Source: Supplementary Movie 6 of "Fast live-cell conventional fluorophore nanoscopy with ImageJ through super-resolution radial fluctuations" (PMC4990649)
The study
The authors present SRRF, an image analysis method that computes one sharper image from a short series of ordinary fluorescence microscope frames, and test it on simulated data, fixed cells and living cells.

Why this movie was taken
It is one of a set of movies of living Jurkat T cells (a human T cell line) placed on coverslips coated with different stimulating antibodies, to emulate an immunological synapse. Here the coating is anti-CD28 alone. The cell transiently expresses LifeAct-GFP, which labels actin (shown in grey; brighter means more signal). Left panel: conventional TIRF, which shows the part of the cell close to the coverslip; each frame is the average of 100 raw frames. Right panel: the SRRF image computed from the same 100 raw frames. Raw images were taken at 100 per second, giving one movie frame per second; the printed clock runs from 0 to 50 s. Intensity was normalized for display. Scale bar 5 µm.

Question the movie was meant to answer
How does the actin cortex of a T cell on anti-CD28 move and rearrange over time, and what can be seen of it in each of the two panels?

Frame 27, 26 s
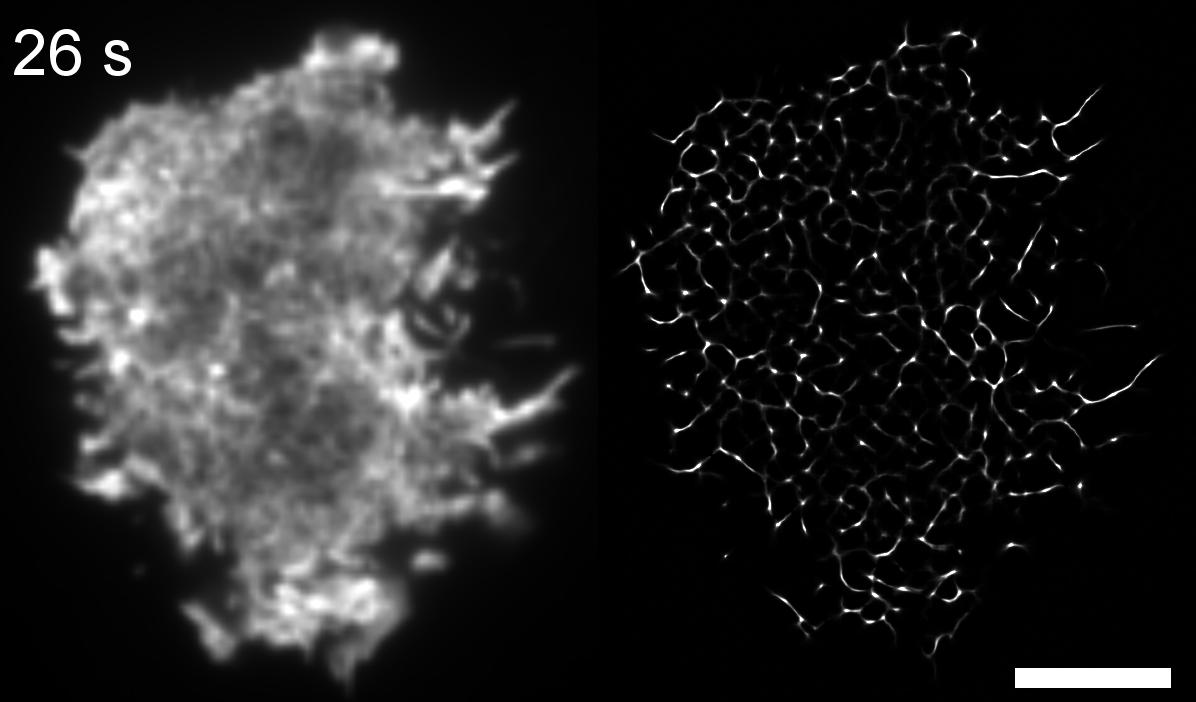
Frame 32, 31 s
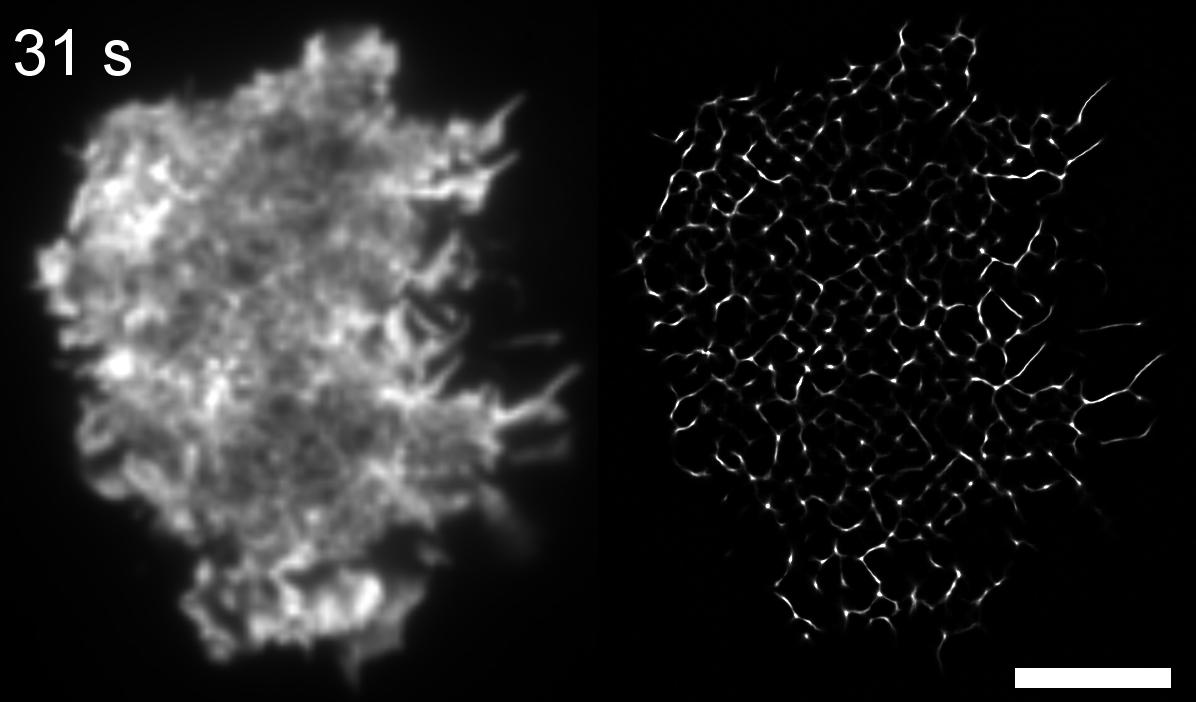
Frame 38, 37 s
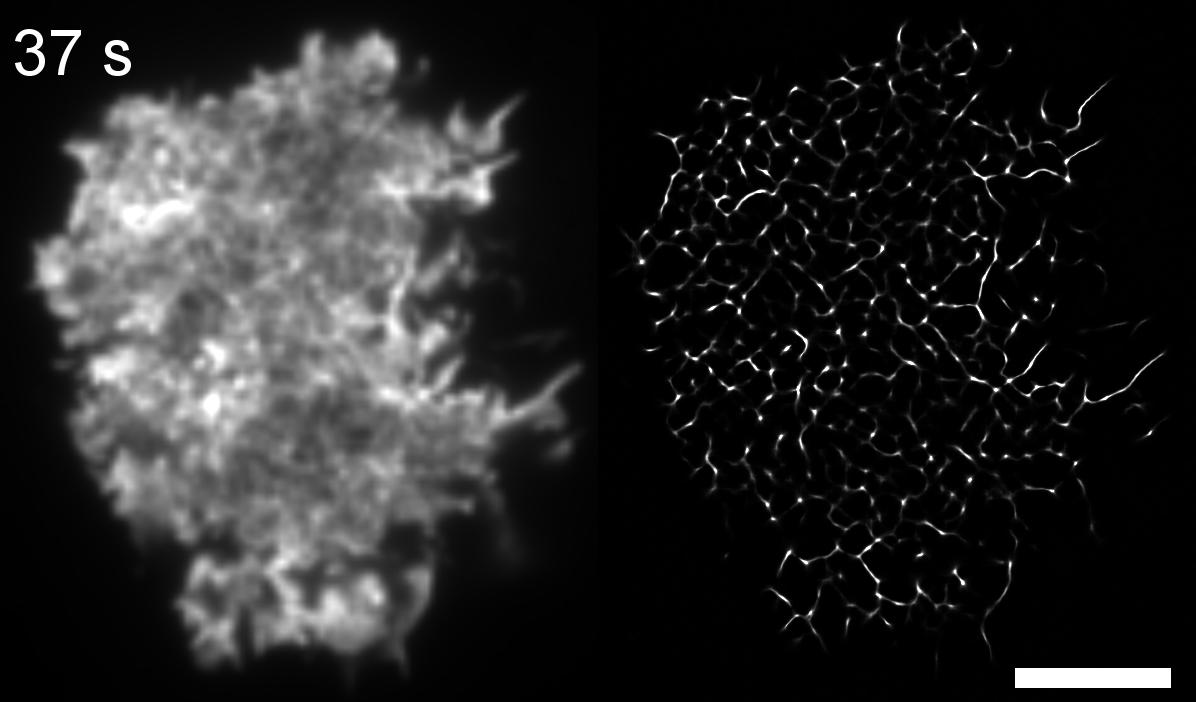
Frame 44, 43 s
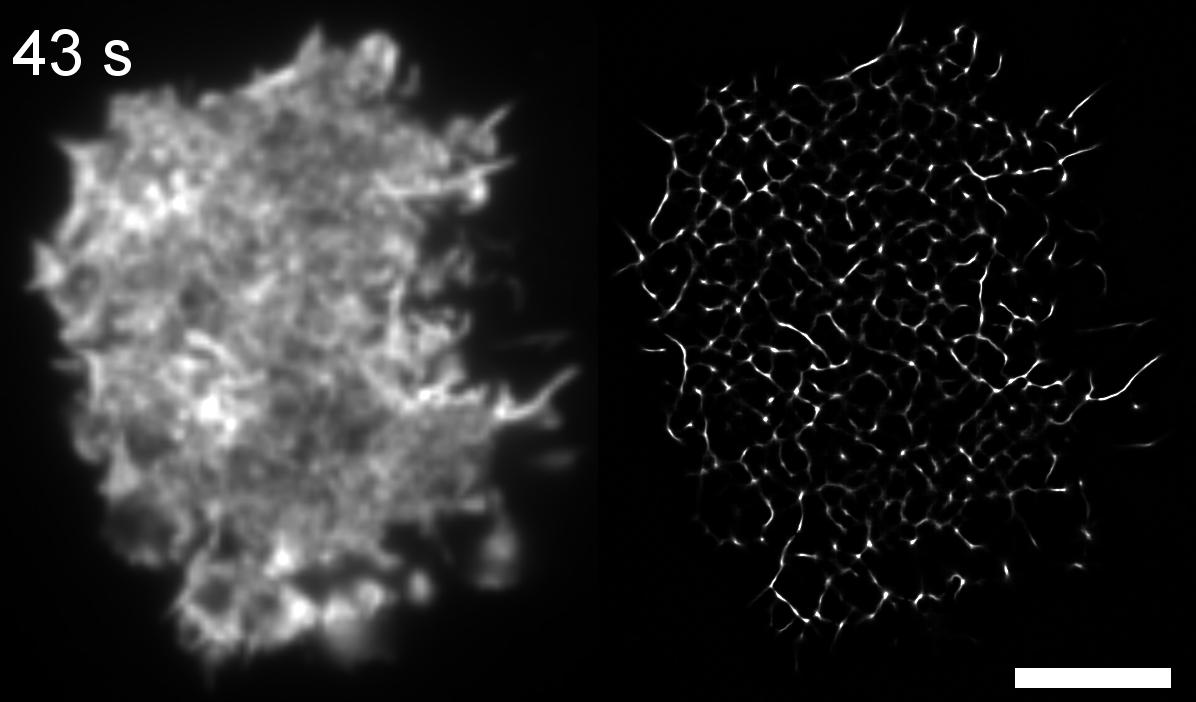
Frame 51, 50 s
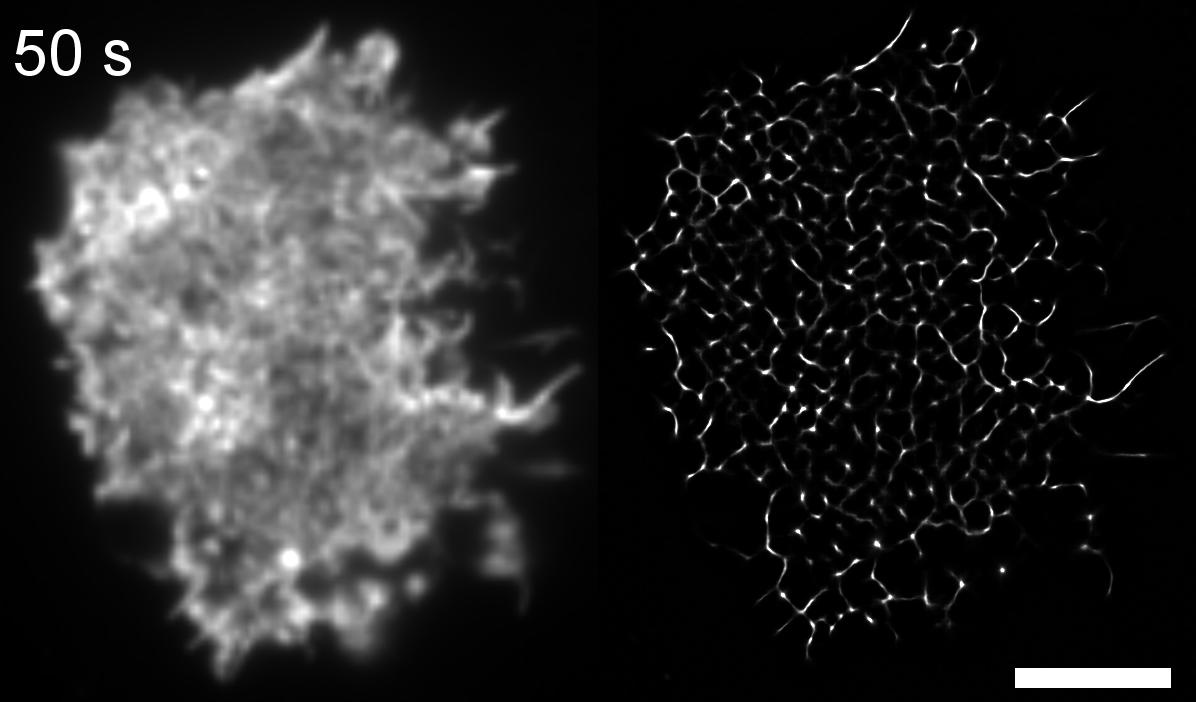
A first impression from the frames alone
A long-lived actin hub that repeatedly forms and dissolves arcs and satellite puncta around itself. The notes stress that foci are transient. However, the lower punctum of the pair that resolves at about 32-34 s stays within a few tenths of a micrometre (by eye) to 50 s, while the actin around it changes form: a cluster with a dim centre at 36-38 s, curved arcs at 40-44 s, then a rosette of small spots at 46-50 s. A fixed core with changing arcs suggests an organising site rather than random density fluctuation. Self-organised cortical patterns that move between rings or vortices and star-like asters have been described in other cells. A podosome-like core, a CD28 cluster or an endocytic site are alternatives. None of these components is labelled, so identity is a guess.

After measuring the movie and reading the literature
Steady actin spot inside a fast-changing actin patch
In one T cell on anti-CD28, one bright actin spot stays within about 0.25 micrometres for the last 18 seconds while the actin beside it changes quickly, but nothing measured shows that the spot organises those changes.

The tests that would decide whether this spot organises its surroundings (unclipped raw frames, labelled receptor or membrane, inhibitors, more cells) cannot be run on this movie. What follows is one spot in one cell.

From about 26 s a pair of bright actin spots resolves in the left-centre interior. The lower one stays put: its node in the registered SRRF panel is continuous in 25 of 25 frames and wanders within 0.19 x 0.16 µm after 32 s, with negligible cell drift. The TIRF core is clipped from 30 s and joins a neighbour at 42-44 s, so inner structure and silent replacement cannot be judged. Long life is not exceptional: 12 of 88 interior nodes last the same 21 frames, and four spots hold higher minimum contrast.

The surroundings do change fast: the annulus decorrelates faster than at 98% of 832 overlapping positions, and faster than around all 8 other long-lived spots tested in that window, the sibling aside. But the fastest remodelling lies about 1.9 µm above, beside the upper sibling, which by eye becomes a comma, then arcs at 38-44 s, then fades. Equally fast patches occurred elsewhere earlier in the cell. Tangential order near the core is within null scatter. Farther out it is persistently positive, up to 1.8 SD, and nearby node counts sit at or slightly above the 95th percentile; both lean weakly towards a hub. The late 'rosette' is a one-sided row of about four puncta. The sequence happens once, so 'repeatedly forms and dissolves' is not supported.

My best reading (about 0.6, inference) is a locally brightening, fast-turning-over patch that produced two foci, one persistent and one converting to arcs. Membrane approach may contribute: the annulus brightened about 1.5-fold against 1.15-fold for the interior.

The paper calls this condition non-directed with a random velocity field and marks no such structure in Figure 4. Sample frames of three other T-cell movies show no comparable sequence (0 of 3), though two with valid scale contain long-lived spots, a few with labile surroundings. The nearest paper opened describes B-cell foci and fibres that merge, split and interconvert, mostly within 5 s. What remains as new is a single longer-lived example in a Jurkat cell on anti-CD28.

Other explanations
1. Organising hub (podosome-like core, or a CD28/WASp cluster driving arcs and satellites), about 0.12. For: stable core, labile neighbourhood, slightly raised puncta, weak outer-annulus tangential order. Against: fast zone centred about 1.9 µm away, no inner circular order, best-fit arc centre does not settle on the core, one-sided satellites, one sequence. The deciding tests (perturbation, labelled components, raw frames) cannot be run here.
2. Membrane approach or thickening in the evanescent field, about 0.18. For: annulus mean rises about 1.5-fold while fine contrast rises less (SD 16.6 to 21). Against: the fine pattern changes rather than only scaling. No membrane dye, so it cannot be separated and may coexist with the best explanation.
3. Display or SRRF artefact explaining the whole event, about 0.05. For: TIRF core is clipped; SRRF favours lines and nodes. Against: panels agree once registered, drift is negligible.
4. Several successive spots, about 0.05. For: clipped pixels and the 42-44 s merger; the small-scale LoG track lasted only 6 frames. Against: SRRF node continuous in 25 of 25 frames.

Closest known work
Nearest: PMC6917489 (opened). Lifeact TIRF of B-cell synapses: foci and fibres appear stochastically and often merge, split or interconvert; most foci last <5 s; Arp2/3 makes foci, formins the fibres; the architecture does not need antigen stimulation. Same: foci turning into fibres in a lymphocyte contact. Left as new: only that one Jurkat cell on anti-CD28 shows a focus lasting over 18 s beside a fast-remodelling patch.
PMC4355629 (opened): WASP-dependent foci in primary T cells; foci not detected in Jurkat on anti-CD3/ICAM1 bilayers. Differs: receptor labelled, other stimulus.
PMC5316839 (opened): HeLa vortices (about 500 nm), stars and asters, Arp2/3-driven. Differs: clear ring or radial order there; none beyond null scatter here.
PMC5708734 (opened): cortical actin nodes linking the meshwork, about 240 nm, recruiting podosome proteins. Similar kind of node, other cell type.
PMC12936205 (opened): anterograde actin waves in primary T cells, reported missing in Jurkat; a different, directed phenomenon.

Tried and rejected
The first small-scale LoG track lasted 6 frames, because the clipped flat core has no stable maximum; SRRF-node tracking replaced it. Before registration SRRF seemed to lack a node at the core; the panel offset explained this. The first remodelling test put the core at about the 0th percentile, but cell-edge gradients inflated the null; high-pass filtering gives the 1.6th percentile. Tangential-order tests gave at most +1.8 SD; they were not calibrated on a known ring, so weak order could be missed and their null result is soft. Movie 8 numbers in checks used 19.5 instead of about 47 nm/px and are not used. Not run: raw-frame radial kymograph, membrane or receptor label, inhibitors (no data).

